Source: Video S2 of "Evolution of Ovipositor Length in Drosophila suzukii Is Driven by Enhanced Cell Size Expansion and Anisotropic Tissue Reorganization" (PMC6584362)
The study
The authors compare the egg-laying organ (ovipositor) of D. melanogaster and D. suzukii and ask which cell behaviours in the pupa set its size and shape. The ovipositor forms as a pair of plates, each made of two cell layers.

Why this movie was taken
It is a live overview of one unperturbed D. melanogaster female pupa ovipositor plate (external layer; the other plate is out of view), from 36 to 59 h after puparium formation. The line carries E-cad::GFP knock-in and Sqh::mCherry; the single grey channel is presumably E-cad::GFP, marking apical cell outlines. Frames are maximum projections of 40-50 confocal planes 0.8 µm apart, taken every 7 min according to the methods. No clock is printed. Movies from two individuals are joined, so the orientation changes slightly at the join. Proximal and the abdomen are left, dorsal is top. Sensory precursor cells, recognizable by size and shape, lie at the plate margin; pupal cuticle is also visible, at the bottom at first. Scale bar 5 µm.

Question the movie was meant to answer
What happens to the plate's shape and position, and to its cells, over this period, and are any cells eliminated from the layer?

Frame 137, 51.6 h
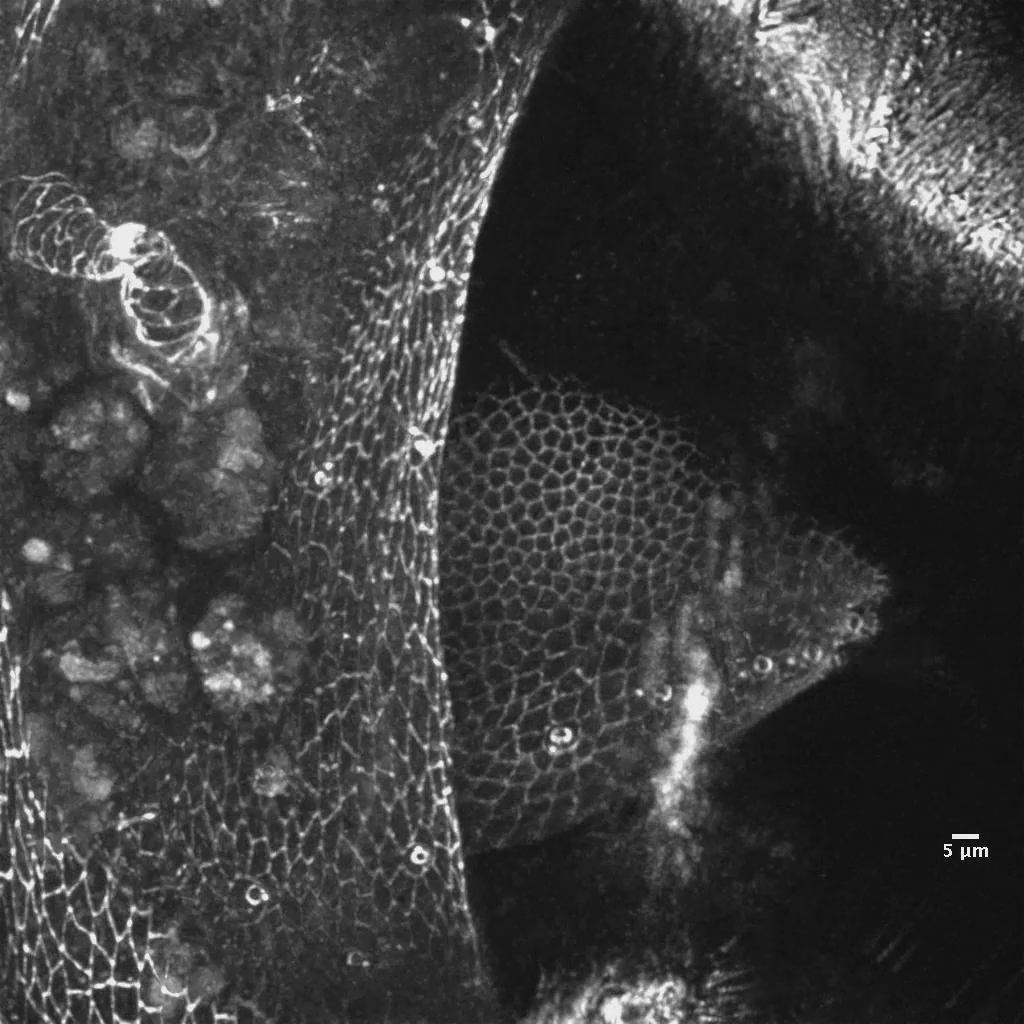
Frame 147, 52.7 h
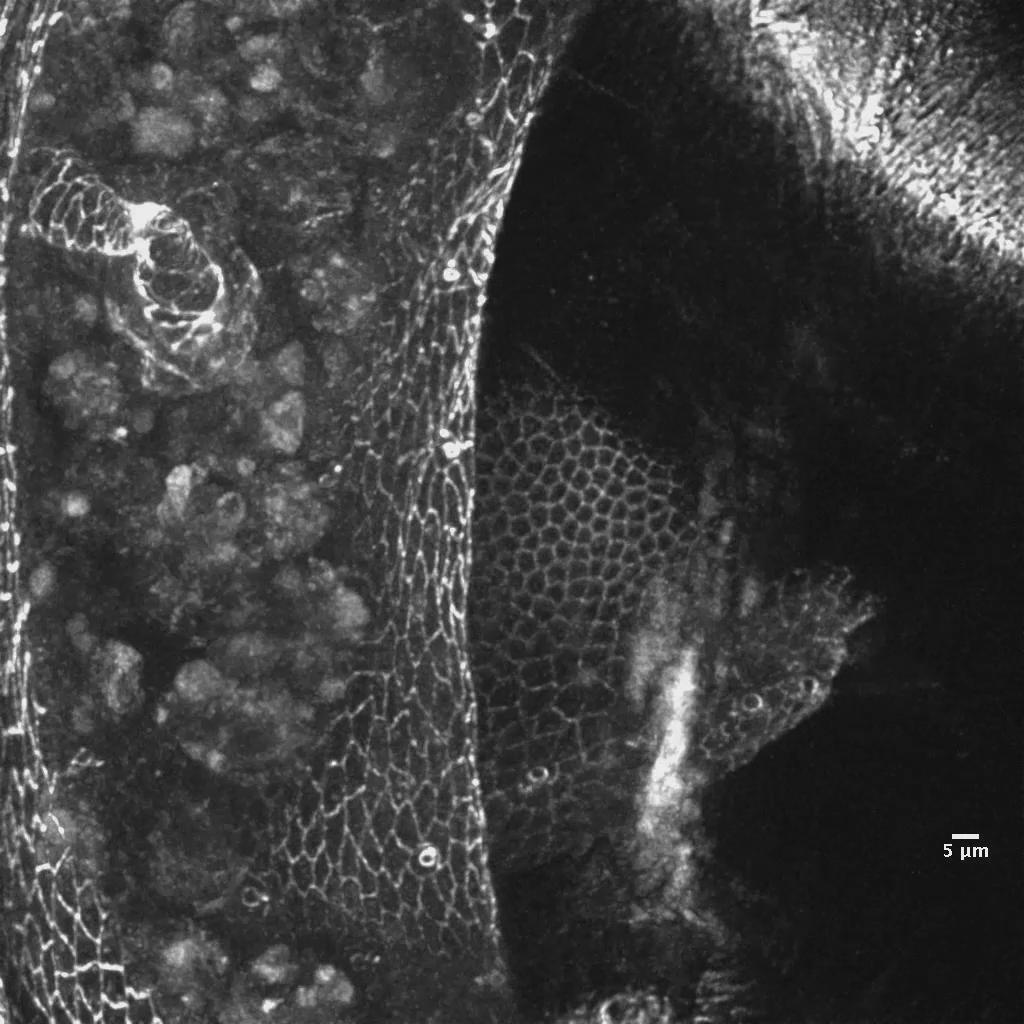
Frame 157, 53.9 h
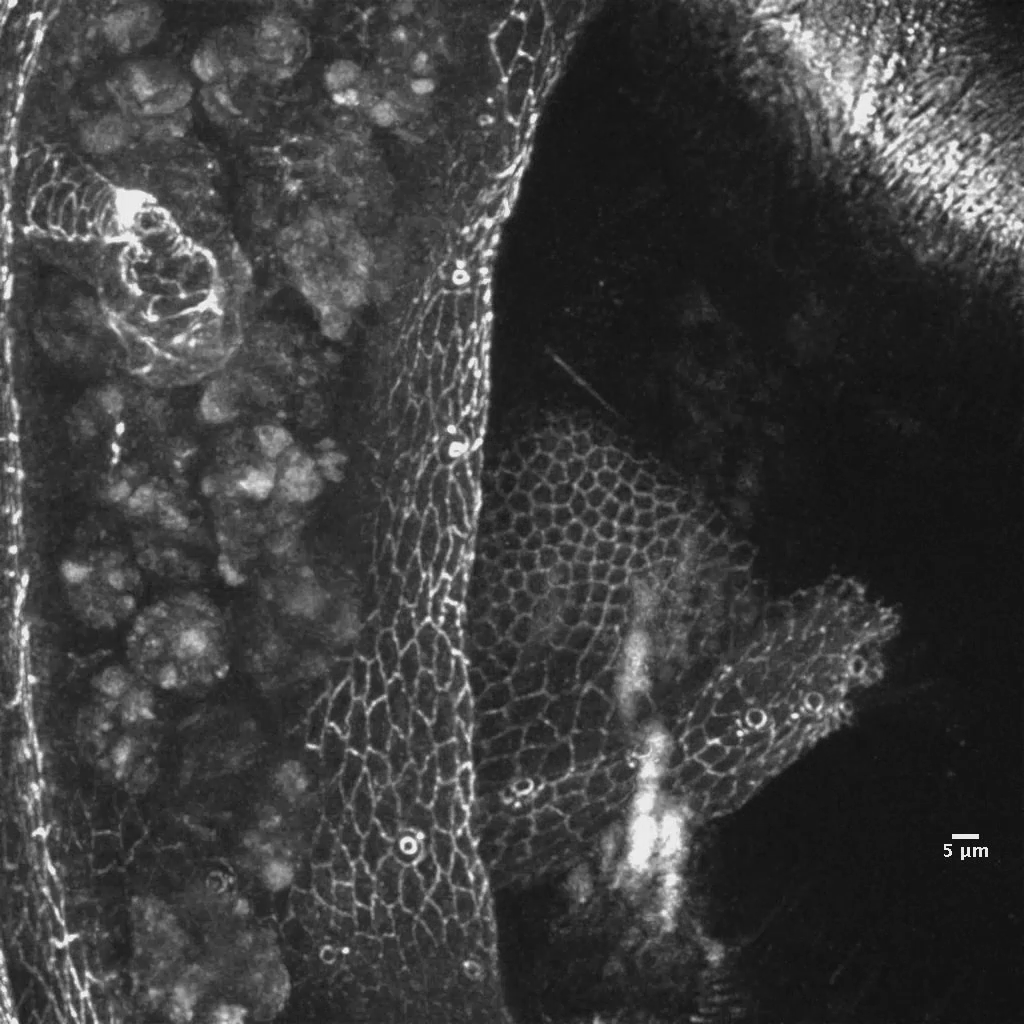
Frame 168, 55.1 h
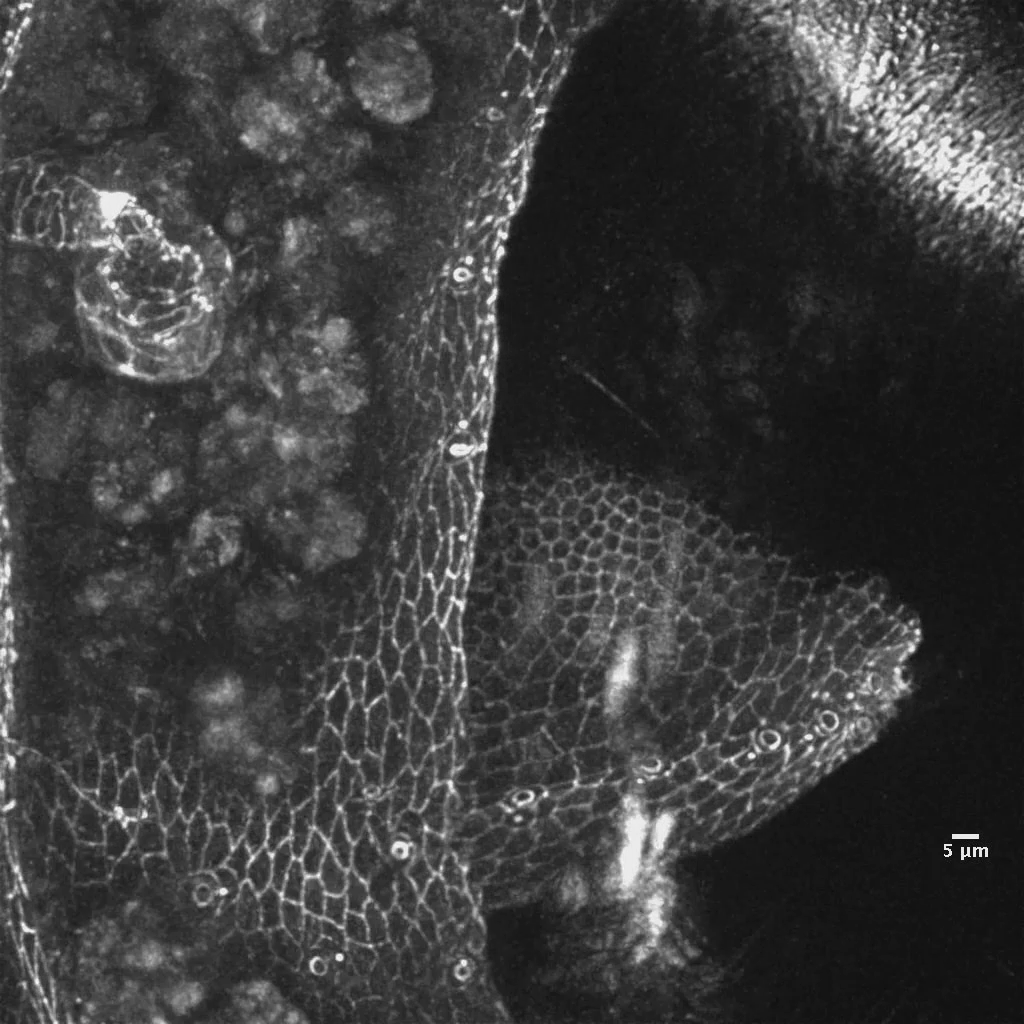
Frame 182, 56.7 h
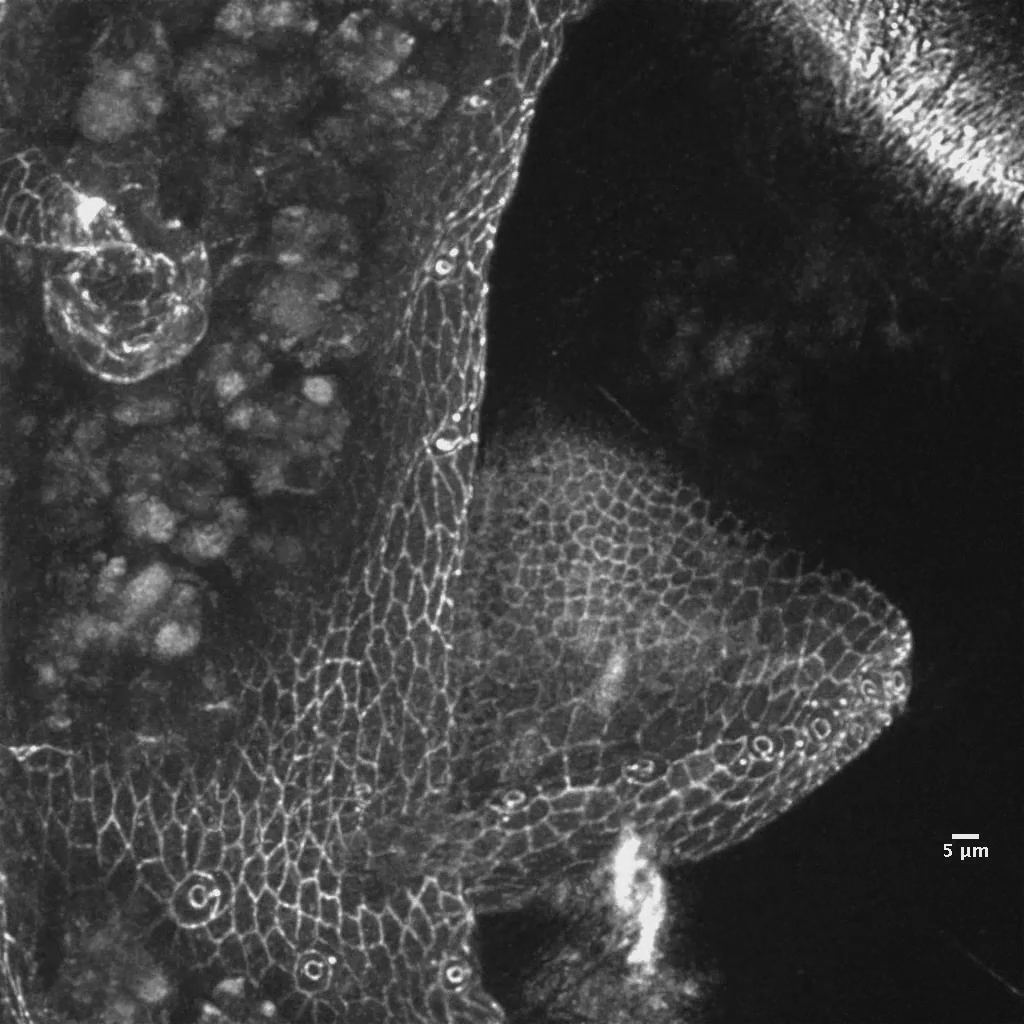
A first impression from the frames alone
Plate and abdomen change relief in opposite directions, as if fluid were exchanged between them. At about 51-54 h the abdominal mesh largely leaves the stack (an inferred bulge), while the plate tip becomes ragged and the dome is separated from it by a notch. From about 55 h abdominal mesh returns, the notch fills, the tip becomes smooth and rounded, and the dome swells or unrolls. The reciprocal timing is visible; the cause is not. Inference: internal fluid pressure may first fill the abdomen while the plate slackens, then reinflate the plate. Muscle action, or tilting of the whole terminalia, could produce the same sequence.

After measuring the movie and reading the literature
Ragged organ tip probably leaves the imaged depth
In one fly pupa the tip of the egg-laying plate looks torn and later refilled, most likely because part of it slips out of the imaged depth and back while the rear of the animal moves; the parts we could follow kept growing, and fluid exchange was not seen.

The decisive tests cannot be run: the movie holds maximum projections only, so surface height, volume and fluid cannot be measured, and only one pupa covers this period (the other movie ends at 44 h).

Between about 50 and 56 h the plate of this pupa does appear to slacken and refill. Its tip frays, a notch separates it from the dome, and the outline later rounds off. Visible tip area is smallest at frame 146 and has recovered by about frame 175. That picture is real.

The pairing with the abdomen is not established. The mid-abdominal surface is missing from the first frame of this pupa, with fat body showing through. Of two abdominal patches measured, the one beside the plate falls and rises with the tip (r=+0.78) and the other runs opposite (r=-0.74). Slow single-cycle curves like these cannot decide a cause.

A deflating plate might shrink. Three of three projected spacings between three tracked margin sensory cells did not, within 0.1 um after smoothing, and the median apical area in a dome patch rose from 6.2 to 13.6 um2 by frame 147. The paper's fixed plates also grow from 48 to 54 h, though none was fixed at 51-53 h. Against this reading, the most distal spacing stalls at 10.1 um during frames 132-142, and a scalloped tongue of the tip stays visible throughout. Some real folding is possible.

The ragged edge is better read as an edge of the imaged volume. One distal sensory cell, of at least three crowded there, is visible to frame 141, a ghost at 143-151, and back by 155. I could not follow the others, and an automatic ring count failed. Pupa 1 offers one control: its dome outlines dissolve into haze and return abruptly at frame 77, and the tip shows a milder form of this change. The stack is only about 32-40 um deep. Plate angle, two of three abdominal landmarks and visible cuticle reverse around frames 138-150; the third reverses near 168. This suggests movement of the rear of the animal, perhaps with drift. Its cause is untested.

The source paper describes traction toward the abdomen and warns of cells leaving view, but not this episode in the passages read. Pupal hydrostatic movement is known at earlier, faster stages; a genital-cuticle tether is known in males. I put imaging-volume loss over slow tissue movement at about 70%, real tip folding 18%, fluid exchange 4%.

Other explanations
1. Real local crumpling, folding or retraction of the tip, alone or with clipping (about 18%). For: scalloped tongue, C-D stall, cuticle-like streak across the plate, genital-cuticle tether known in males. Against: 1 sensory cell fades and returns in place; spacings do not shrink. Untested: tip cell areas in 3D.
2. Fluid exchange between abdomen and plate (about 4%). For: tip loss overlaps a rightward shift of the abdominal wall (edge x 447 -> about 500); 1 of 2 abdominal patches does run opposite to the tip. Against: the other patch runs with it; dome patch enlarges and margin spacings hold during the supposed slack phase. Untested: volumes, tracer, puncture.
3. Muscle-driven movement of the abdomen (about 4%). For: pupal muscles can change internal pressure. Against: the change takes hours with no jump between 7-min frames. Untested; could also be what moves the organ in the leading explanation.
4. Pure stage or focus drift (about 4% alone). For: cuticle area changes and the cuticle drifts about 6-7 um. Against: tissue landmarks move and reverse relative to cuticle whose in-plane drift does not reverse. Probably contributes.

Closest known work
Nearest, opened: PMC6584362, the source. Same movie, traction toward abdomen, elongation and apical growth; differs in not describing the transient loss and return of the tip. Left as new: only the description of that episode in 1 pupa, probably an imaging-volume effect. PMC8331185 (opened, passages): pupal hydroskeleton and muscle-driven pressure during pupal ecdysis, much earlier and faster; not the ovipositor. PMC7266619 (opened, passages): a Dumpy matrix bundle ties male genitalia to pupal cuticle; supports an anchoring rival. PMC10937369 (opened, passages): male terminalia to 52 h. PMC9116418 (opened, passages): adult female terminalia. PMC4574473 (abstract only): hinge contraction stretches the pupal wing.

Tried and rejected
Whole-abdomen mesh density mixed fat body with epidermis; split by region, though the near-wall box still admits some fat-body texture and plate. Lagged correlations reach 0.9 with either sign for almost any pair of slow curves; not used. Longest reach beyond sensory cell D changed little (21-27.5 um) while median reach dipped to 10.8 um at f146: only part of the tip is lost. Automatic ring counting of tip sensory cells was unreliable (finds nothing at f125 where rings are plain; false hits), so no count of lost cells is claimed beyond one followed by eye. Top or bottom of stack: undecided. Dome segmentation after about f170 rejected for haze.

